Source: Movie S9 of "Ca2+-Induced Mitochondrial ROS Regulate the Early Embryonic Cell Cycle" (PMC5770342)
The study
The authors image reactive oxygen species in Xenopus laevis eggs and early embryos carrying HyPer, a fluorescent sensor of hydrogen peroxide, and use chemical inhibitors to test where these species come from and what they do in early development.

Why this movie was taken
It is a wash-out test. Fertilized embryos expressing HyPer were kept in a reversible mitochondrial inhibitor (about 40 min in the matching experiment), then moved at the 4-cell stage to fresh medium without it and filmed every 30 s. Left panel: embryo previously in 10 mM malonate (complex II inhibitor). Right panel: embryo previously in 3 mM sodium azide (complex IV inhibitor). Colour is the HyPer ratio (500/430 nm) on the printed 0 to 2 scale, blue low, through green, yellow and red to white high; a higher ratio reports more hydrogen peroxide, though HyPer is also sensitive to pH. Speckle outside the embryo is background. No clock or scale bar is visible in the two frames supplied, and the right panel and labels are dim or absent in the first.

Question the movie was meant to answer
After the inhibitor is removed, does the HyPer ratio change, when and where in the embryo, and does this differ between the two treatments?

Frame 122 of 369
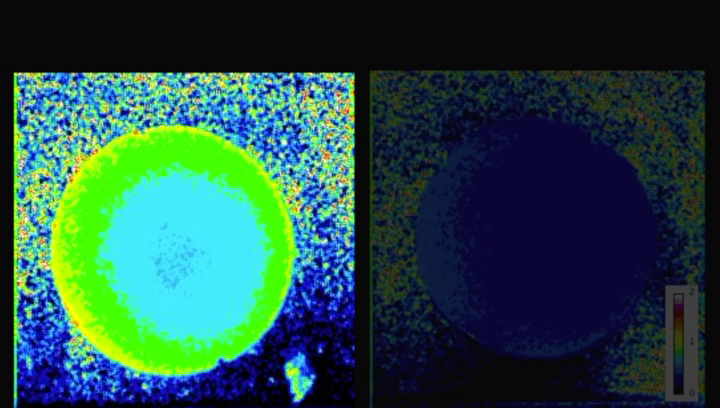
Each panel shows an early frog embryo, a large yolky cell cleaving into smaller ones on maternal stores, with ATP supplied largely by inherited mitochondria. In the respiratory chain, complex II feeds electrons from succinate to ubiquinone and complex IV passes them to oxygen. Electrons that leak on the way form superoxide, which dismutates to hydrogen peroxide. Peroxide oxidises a cysteine pair in HyPer and raises its ratio, while cellular thiol systems reduce it again, so the ratio reports a running balance. The wash-out asks whether peroxide returns once malonate frees complex II or azide frees complex IV.

The embryo previously in malonate already has a moderate ratio, about 0.8 in its outer zone and 0.7 in the centre, slightly higher still at the rim. Having no earlier frame, I cannot tell whether this is recovery or incomplete suppression. The gradient may be peroxide, but yolk, pigment or curvature could contribute. The azide embryo appears to sit much lower, probably near 0.3, slightly higher along one flank, though its panel is dimmed, so this reading is provisional. Low peroxide would fit blocked respiration, but acidified cytoplasm would also lower HyPer. Neither ratio image resolves cleavage furrows, so division cannot be judged yet.

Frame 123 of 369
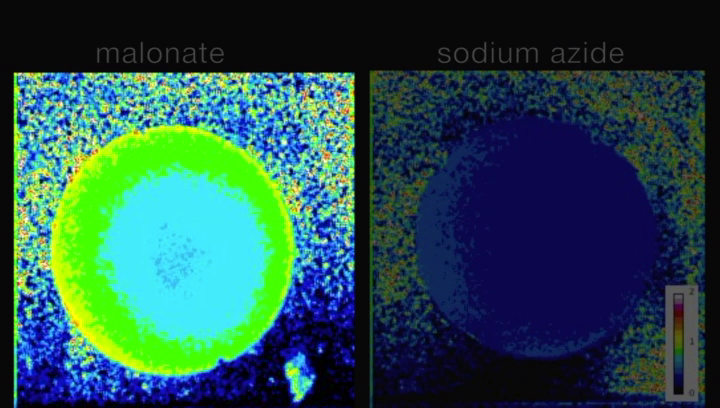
Neither embryo shows a change in its peroxide balance over this interval. The malonate-treated embryo keeps the same moderate ratio, higher at the rim than in the centre. Even the random speckle in the medium around it repeats, so this is probably one acquired image held on screen, with no biological time elapsed. The stillness therefore cannot be read as a stable redox state or as a failure to recover.

The azide-treated embryo looks brighter only because its whole panel, including medium and scale bar, is fading in. Its pattern is unchanged: lowest across most of the embryo and slightly higher along one flank. That strengthens the earlier provisional reading that its HyPer is less oxidised than in the malonate embryo, or that its cytoplasm is more acidic. A difference in how quickly or fully the two blocks reverse is possible, but one time point cannot show it.

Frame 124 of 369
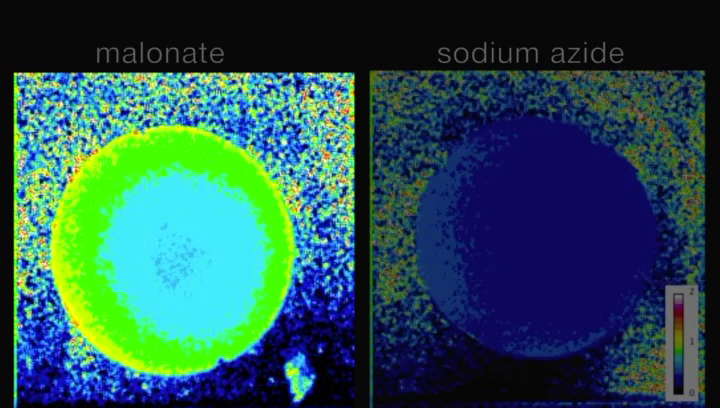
Neither embryo changes its peroxide balance here. The azide-treated embryo looks brighter only because its panel is still fading in along with the surrounding medium and scale bar. The ratio is drawn in steps, so a real rise in HyPer oxidation should first shift the border between the lowest zone and the slightly higher flank. That border, down to its small islands, stays in place, as do the zones of the malonate-treated embryo.

This is still probably one held image per embryo, so it says nothing about how fast complex II or complex IV recovers after wash-out. It leaves only a starting contrast, with HyPer less oxidised, or the cytoplasm more acidic, in the azide-treated embryo. If azide's block on complex IV is relieved and peroxide production resumes, the higher zone should spread across that embryo in later frames.

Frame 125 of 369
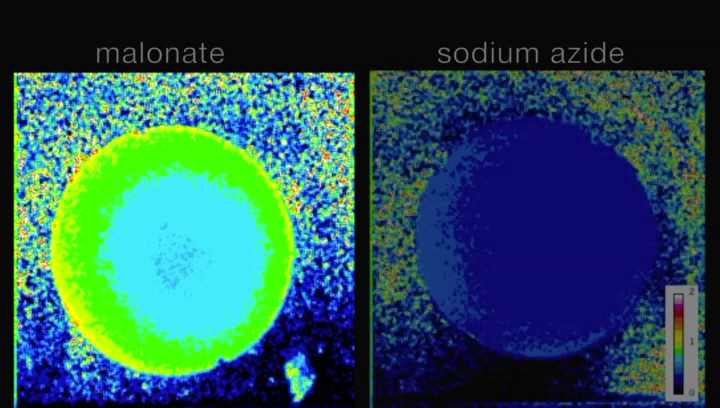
Neither embryo shifts its peroxide balance over this interval. The azide-treated embryo keeps the same border between its lowest zone and its slightly higher flank, and only its panel's fade-in continues. The malonate-treated embryo also keeps its zones, so this still says nothing about recovery of complex II or complex IV.

The held images do offer one caution about where peroxide is made. Both embryos have their highest ratio at the edge, and in both the raised edge is broadest on the same side of the field. Separate embryos need not share an orientation around their animal-vegetal axis, so this common bias is probably partly optical, from uneven lighting or the curved surface, rather than a local source of peroxide. The large overall difference between the embryos is harder to explain that way and still fits less oxidised HyPer, or more acidic cytoplasm, after azide.

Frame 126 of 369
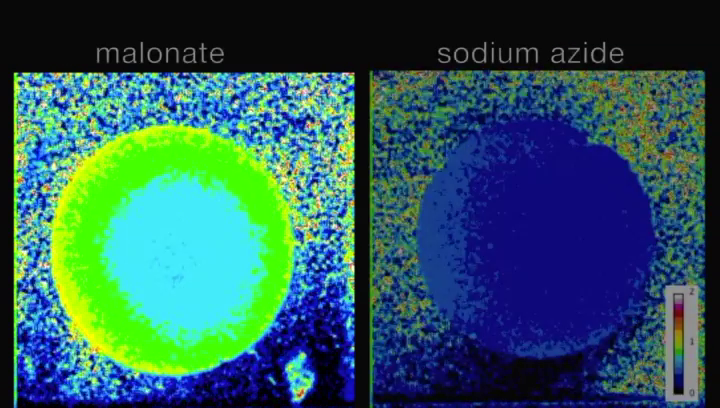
Both embryos' HyPer ratio edges upward, the first possible sign of peroxide returning after wash-out. The speckle in the medium is now new, so this is a fresh image of each embryo, probably about 30 s later. In the malonate-treated embryo, the lowest central patch nearly vanishes, the central zone shrinks slightly and the high rim broadens. In the azide-treated embryo, the higher flank extends a little inward and scattered islands appear beyond it.

Because several ratio borders shift together, a small rise across the cytoplasm fits better than one local source. Malonate leaving complex II and azide leaving complex IV could restart electron flow, and with it superoxide leak and peroxide formation. Recovering cytoplasmic pH would also raise HyPer. However, stepped display exaggerates small changes, and a shared shift could be illumination drift or frame-to-frame noise, so recovery remains provisional. The azide-treated embryo still has far the lower ratio, and neither shows a resolvable furrow.

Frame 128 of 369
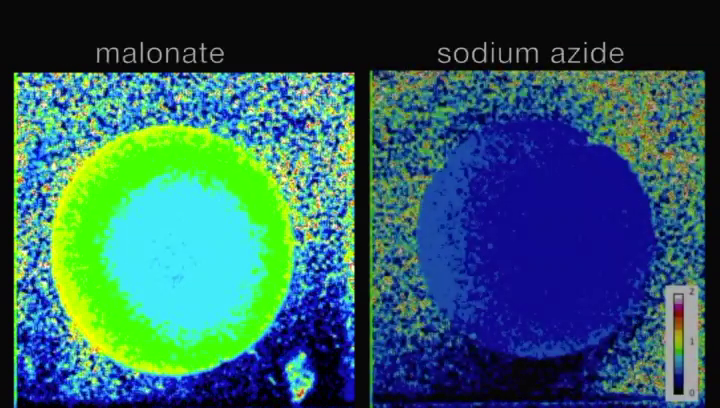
Neither embryo visibly changes its peroxide balance here. The ratio zones of the malonate-treated embryo, the islands beside the higher flank of the azide-treated embryo and the speckle in the medium all repeat. These are therefore probably the same held images, and the azide panel is still only fading in. The small rise noted earlier is neither strengthened nor weakened, because no later measurement has been shown.

That rise rests on a single step of about 30 s. In other cells, HyPer usually takes minutes to settle after peroxide changes, as thiol systems keep reducing it, so one step would probably catch only the start of any recovery. If electron flow is resuming through complex II or complex IV, the next fresh images should move the same borders further in the same direction. A move back would point to noise or illumination. For now, the azide-treated embryo's HyPer remains the less oxidised, or its cytoplasm the more acidic.

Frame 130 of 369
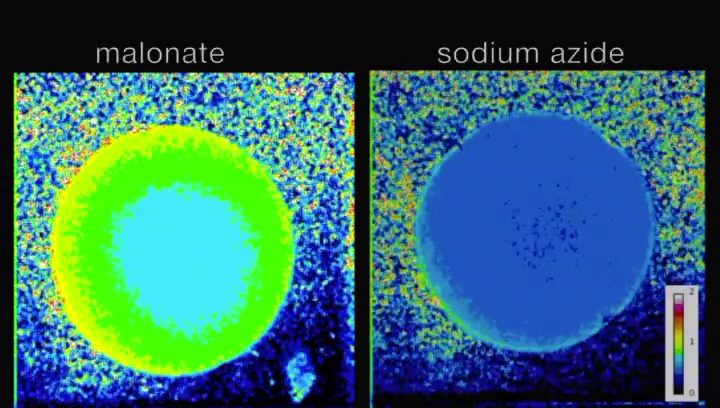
The azide-treated embryo's HyPer ratio has risen almost throughout, and the malonate-treated embryo's rises slightly. Both move the same way as the earlier step, so noise is now less likely and recovery after wash-out more likely. In the azide embryo, nearly all the lowest zone has moved up a level, leaving flecks at the centre, and the rim goes higher still. The scale bar barely brightens, so fade-in cannot explain this. The malonate embryo's central zone only shrinks a little as its high rim widens.

Renewed electron flow through complex IV could be restoring peroxide formation across the azide embryo. Azide also crosses membranes readily as a weak acid, so its exit could raise cytoplasmic pH, and HyPer with it. However, the embryo has shifted slightly and the surrounding medium signal has changed, so altered lighting or background may contribute. A near-threshold ratio would also exaggerate the jump. The azide embryo remains well below the malonate embryo. A small notch in its margin might be a furrow end, but no furrow can be followed inward.

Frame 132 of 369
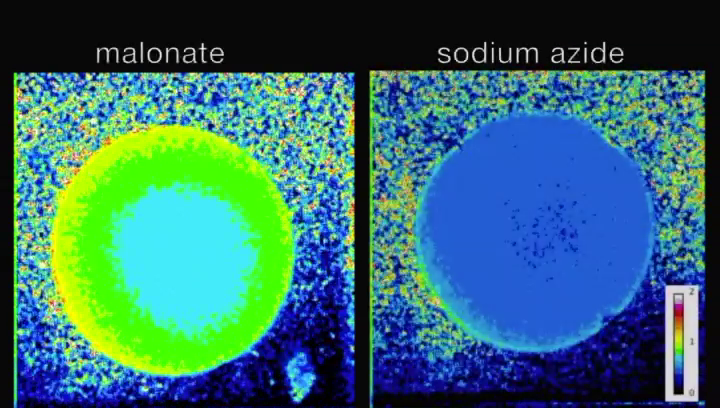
Neither embryo's peroxide balance visibly changes here. The azide-treated embryo keeps every low-ratio fleck at its centre and the same raised rim, the malonate-treated embryo keeps its zones, and the medium speckle repeats. These are probably the same held images, with the azide panel still fading in, so its slight brightening is not further HyPer oxidation. The possible recovery of complex II and complex IV is neither supported nor weakened.

The azide embryo's remaining flecks are probably cytoplasm whose ratio sits just under a display step, rather than organelles or separate peroxide-poor compartments. If peroxide formation or cytoplasmic pH is still recovering, the next fresh image should lose those flecks and carry the higher rim inward; their return would point to noise or changed lighting. The marginal notch is also unchanged, but with probably no biological time elapsed this does not argue against a furrow.

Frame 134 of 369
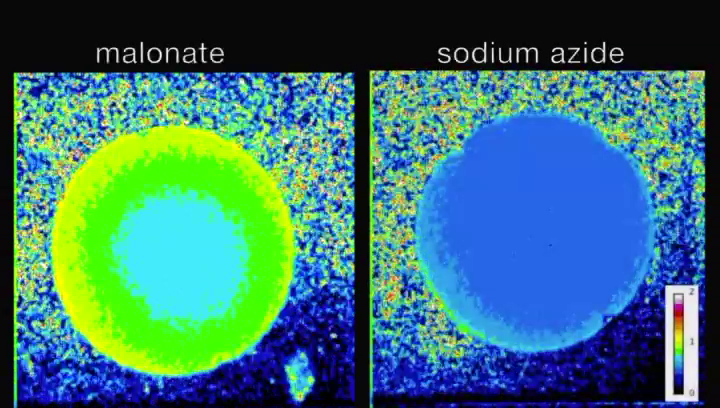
Both embryos' HyPer ratio rises again, the third fresh image in a row to move upward, which makes peroxide recovery after wash-out more likely than random noise. The azide-treated embryo loses almost all its central low flecks and its higher rim reaches further inward, as predicted for continuing recovery. The malonate-treated embryo's central zone shrinks and its highest rim widens around more of the margin.

Electron flow is probably resuming through complex IV and complex II, renewing superoxide leak and peroxide formation. Inhibitor leaving from the surface could let outer cytoplasm recover first, but the rims were already higher, so a uniform rise would also carry these borders inward. Rising pH remains possible, and parts of the medium also read higher, so shared lighting drift is not excluded.

The azide embryo's outline is now more scalloped, with clearer indentations on its upper margin. These may be furrow ends between rounding blastomeres, though no furrow crosses the surface.

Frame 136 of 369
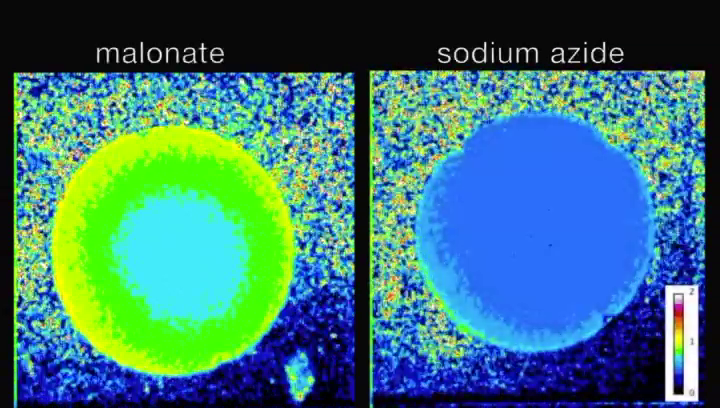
Neither embryo changes its peroxide balance here. The azide-treated embryo keeps its last few low-ratio flecks, its raised rim and its marginal indentations, and the malonate-treated embryo keeps its zones. The medium speckle repeats too, so these are probably the same held images with the azide panel finishing its fade-in. The possible recovery, and the question of whether the indentations are furrows, stay where they were.

The azide embryo's low ratio deserves caution. In other mitochondria, blocking complex IV can back electrons up onto upstream carriers and increase superoxide leak, and azide also inhibits catalase, which breaks peroxide down. Both would tend to raise HyPer, not lower it. The low starting ratio therefore suggests either that peroxide production in these embryos depends on sustained electron flow, or that acidic cytoplasm is lowering the sensor's reading. A pH-matched control sensor would separate these; this movie cannot.

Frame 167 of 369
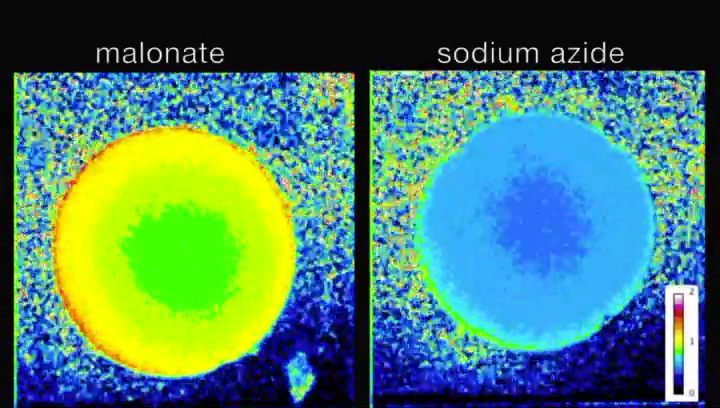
Both embryos keep oxidising their HyPer, so peroxide is probably recovering for minutes after wash-out, not flickering between images. Over perhaps 3.5 min, judging by the image spacing, the malonate-treated embryo rises steadily: its centre climbs to its former middle level and its rim passes 1. The azide-treated embryo barely changes at first, then its next zone spreads inward, leaving only a low core. The fragment beside the malonate embryo does not rise with it, which weakens my earlier concern about lighting drift.

Resumed electron flow through complexes II and IV, with renewed superoxide leak, would explain this. Rising pH or a cell-cycle-linked change could too. Each gradient mostly moves upward intact, suggesting production throughout the cytoplasm rather than a wave from the surface. The azide embryo lags further behind over this interval, perhaps because it started from deeper suppression.

Its marginal indentations have softened, as expected if blastomeres flatten together after cleavage, though no furrow is resolved.

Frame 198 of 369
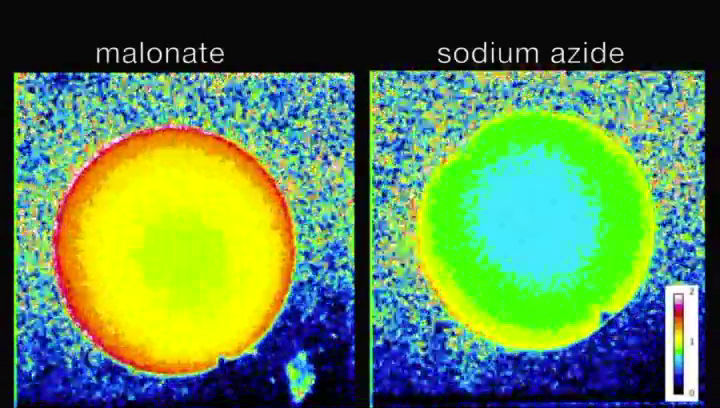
After lagging through the previous interval, the azide-treated embryo's HyPer is now oxidising faster than the malonate-treated embryo's and has begun to narrow the gap. Over perhaps 3.5 min its core climbs about two display levels, and its raised margin spreads inward fastest at the end, nearing 1 at the rim. The malonate embryo's centre gains about one level, while its rim climbs well above 1. The medium shows no comparable rise.

Azide probably leaves readily as the neutral acid, releasing complex IV across the cytoplasm, whereas charged malonate may exit more slowly. Renewed electron flow would restore superoxide leak and peroxide, though departing azide could also raise pH. The inward-moving borders still fit a pre-existing gradient lifted as a whole.

A notch deepens in the azide embryo's lower margin, and a smaller one appears in the malonate embryo. Both are probably furrow ends between rounding blastomeres, so the rise may include a cell-cycle component.

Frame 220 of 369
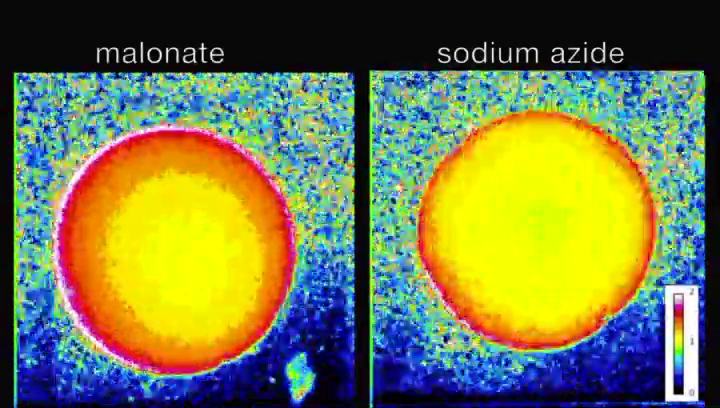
The azide-treated embryo's HyPer oxidises rapidly and more than halves its gap with the malonate-treated embryo, from about 0.3 to 0.14 in mean ratio. Over perhaps 3 min its core climbs about three display levels to near 1, in steady steps, and its rim passes well above 1, bringing it close to where the malonate embryo began this interval. The malonate embryo changes little at first, then its high outer zone widens inward and its rim nears the top of the scale. The medium around it briefly brightens without lifting the embryo, which argues further against a background artefact.

This pace fits quick azide exit and fast return of complex IV turnover, with peroxide formation resuming through the cytoplasm, though rising pH could contribute.

The azide embryo's marginal notches sharpen, then soften without disappearing, and the malonate embryo's shallows, probably as blastomeres round up and then flatten together around cleavage. The azide embryo's ratio climbs through both phases, so shape change alone does not explain it; a cell-cycle contribution remains possible.

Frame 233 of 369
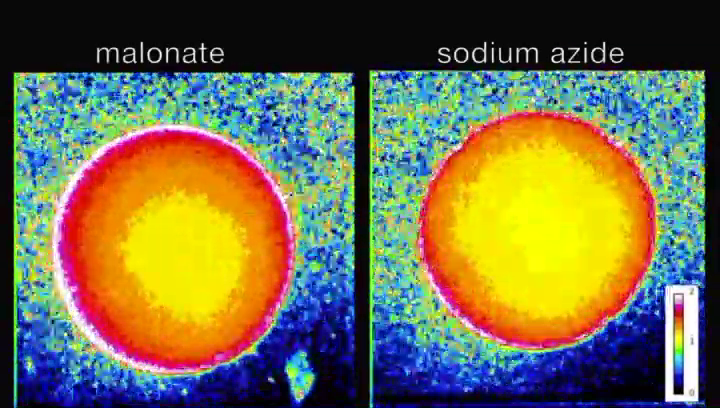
Both embryos' HyPer keeps oxidising over perhaps 1.5 min, with the azide-treated embryo following the malonate-treated one up the scale. The azide embryo first loses its last low patch at the core. Its higher outer zone then widens inward, mostly in the final step, and now resembles a slightly weaker version of where the malonate embryo began this interval. The malonate embryo's middle zone contracts more steadily as its rim reaches the top of the scale.

Complexes IV and II are probably both passing electrons again, so peroxide formation is outpacing removal by cellular thiol systems, though rising pH remains possible. The medium does not rise with the embryos. The thin, lopsided extreme rim may be partly optical, so the broader inward shift is better evidence.

The azide embryo's softened marginal notches linger: one persists low on the margin and another sharpens slightly above before both flatten further. They are probably furrow ends, so division may be under way, but no furrow is resolved to time the rise against it.

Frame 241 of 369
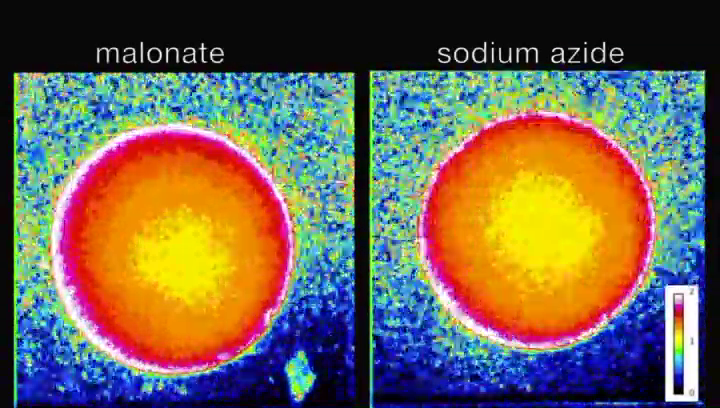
Both embryos' HyPer keeps oxidising over perhaps 1 min, and the azide-treated embryo closes most of its remaining gap. Its central lower zone contracts modestly at first, then sharply, while its rim reaches the top of the scale. It now closely resembles the malonate-treated embryo at the start of this interval, a lag of only about a minute. The malonate embryo's centre shrinks more in the first step than the second, ending smaller and more broken up.

Peroxide formation, probably from renewed flow through complexes IV and II, still seems to exceed removal, although rising pH remains possible. Near a flat centre, a small rise moves a display border far, so the azide embryo's last jump need not mean a burst. The rims are now clipped, leaving the centres more informative.

The malonate embryo's lower margin becomes notched as the azide embryo's notches soften, so their cleavage timing probably differs. Both ratios rise regardless, which argues against a purely cell-cycle-driven change.

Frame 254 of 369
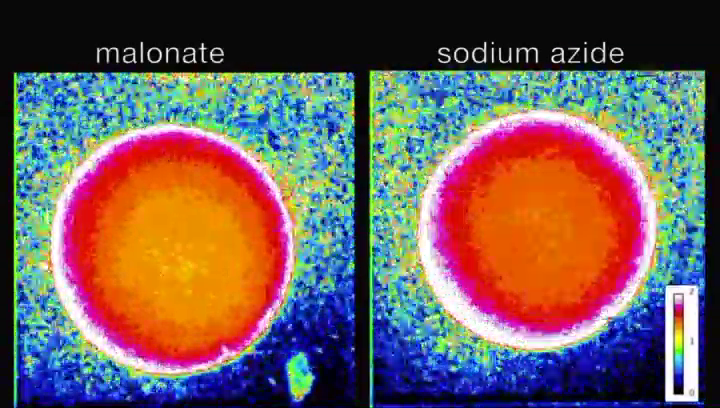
The azide-treated embryo's HyPer overtakes the malonate-treated embryo's over perhaps 1.5 min, so azide's lag reflected a lower start, not a lower ceiling. Its core rises in level steps from about 1.2 to 1.4, past the malonate core at about 1.3, and its off-scale rim thickens all round. The malonate embryo's lowest central patch only shrinks to flecks. Because the azide core climbs through successive levels, its previous jump now looks more like real acceleration than a display effect.

Complex IV has probably regained turnover across the cytoplasm, while lingering malonate may still limit succinate entry at complex II. Residual azide on catalase could also slow peroxide removal, and recovering pH could add to the rise. The medium does not climb comparably.

The azide embryo's outline smooths while a notch, probably a furrow end, persists low on the malonate embryo's margin. Different cell-cycle phases could therefore contribute to the crossover, and one embryo per treatment cannot exclude individual variation.

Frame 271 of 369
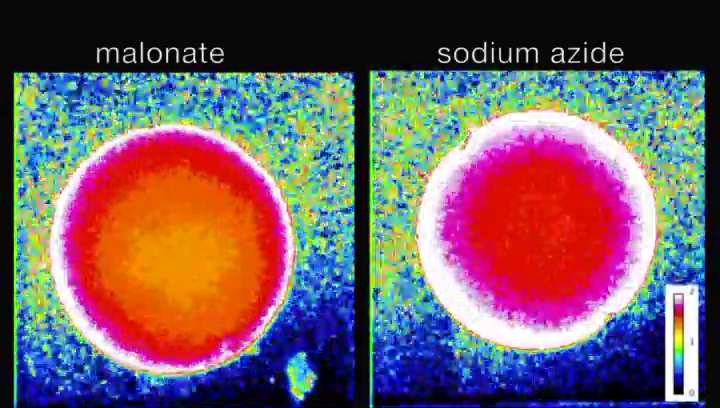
The azide-treated embryo's HyPer pulls further ahead over perhaps 2 min, oxidising quickly at first and more slowly by the end, while the malonate-treated embryo's climbs slowly. The azide core rises from about 1.4 to 1.55 as its lower central zone contracts until almost none remains, and the off-scale rim thickens all round. The malonate embryo loses its last central flecks, and its lower central zone shrinks only slightly.

Peroxide formation still outruns thiol-based removal after complex IV is released, but the slowing suggests the two are approaching balance, although the clipped rim exaggerates any levelling. In other tissues, succinate built up during respiratory block can drive a superoxide burst on release (PMC11066467); a similar burst, lingering catalase inhibition by azide, or alkalinising cytoplasm could lie behind the steep part of the rise. Malonate may still be leaving complex II.

The azide embryo's margin, smooth earlier, now indents at two nearly opposite points, probably the ends of furrows between rounding blastomeres. Its fast rise began before these indentations sharpened, so rounding did not start it, though a cell-cycle contribution remains possible.

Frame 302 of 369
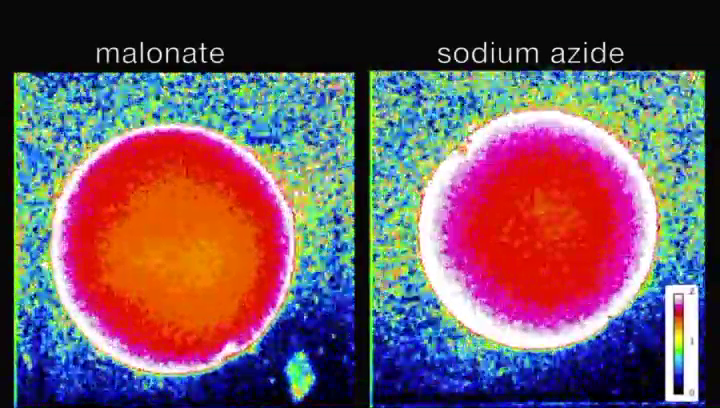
The azide-treated embryo's HyPer peaks and begins to fall, while the malonate-treated embryo's creeps up and then levels off. Over perhaps 3.5 min the azide core first oxidises a little further, losing its last lower flecks as the outer zones thicken inward. After about a minute this reverses: the core zone widens again, the off-scale rim thins, and lower flecks return at the centre. The malonate embryo's lowest central zone shrinks for about two minutes and then holds, with its mean ratio near 1.5, so a shared lighting change is unlikely.

In the azide embryo, removal now seems to exceed peroxide formation. Thiol systems may be catching up, catalase may be losing residual azide, or a burst driven by accumulated succinate may be spent. The embryo's opposed marginal notches are sharp near the peak, and the lower one softens during the fall. A cell-cycle rhythm in peroxide or pH therefore becomes more plausible, superimposed on the recovery. One turn cannot establish an oscillation.

The malonate embryo keeps a marginal notch, probably a furrow end, with no clear fall yet, perhaps because complex II is still recovering or its cycle is out of phase.

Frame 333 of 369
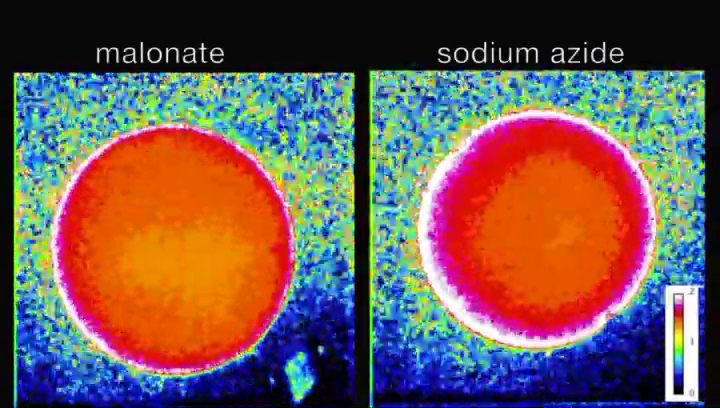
The malonate-treated embryo's HyPer now turns down clearly too, so the fall is shared, though the azide-treated embryo began it a minute or two sooner. Over perhaps 3.5 min the azide embryo's lower core zone spreads in steps across its centre and its off-scale rim thins. The malonate embryo barely changes at first, then its lower zone spreads steadily toward the margin and an even lower central patch enlarges.

The staggered start and lack of a comparable fall in the fragment argue against simple lighting drift, although sensor bleaching is not excluded. Removal by thiol systems now probably exceeds peroxide formation in both, with no sign that respiration is blocked again.

The malonate embryo's lower notch and the azide embryo's upper notch flatten during the falls. In cleaving embryos filmed elsewhere in this study (Movies S10 and S11), HyPer climbs as furrow notches form and falls afterwards, cycle after cycle, so this pairing favours a cell-cycle component superimposed on recovery. Cytoplasmic pH may cycle as well, which HyPer would also register. One fall in each embryo still cannot prove oscillation.

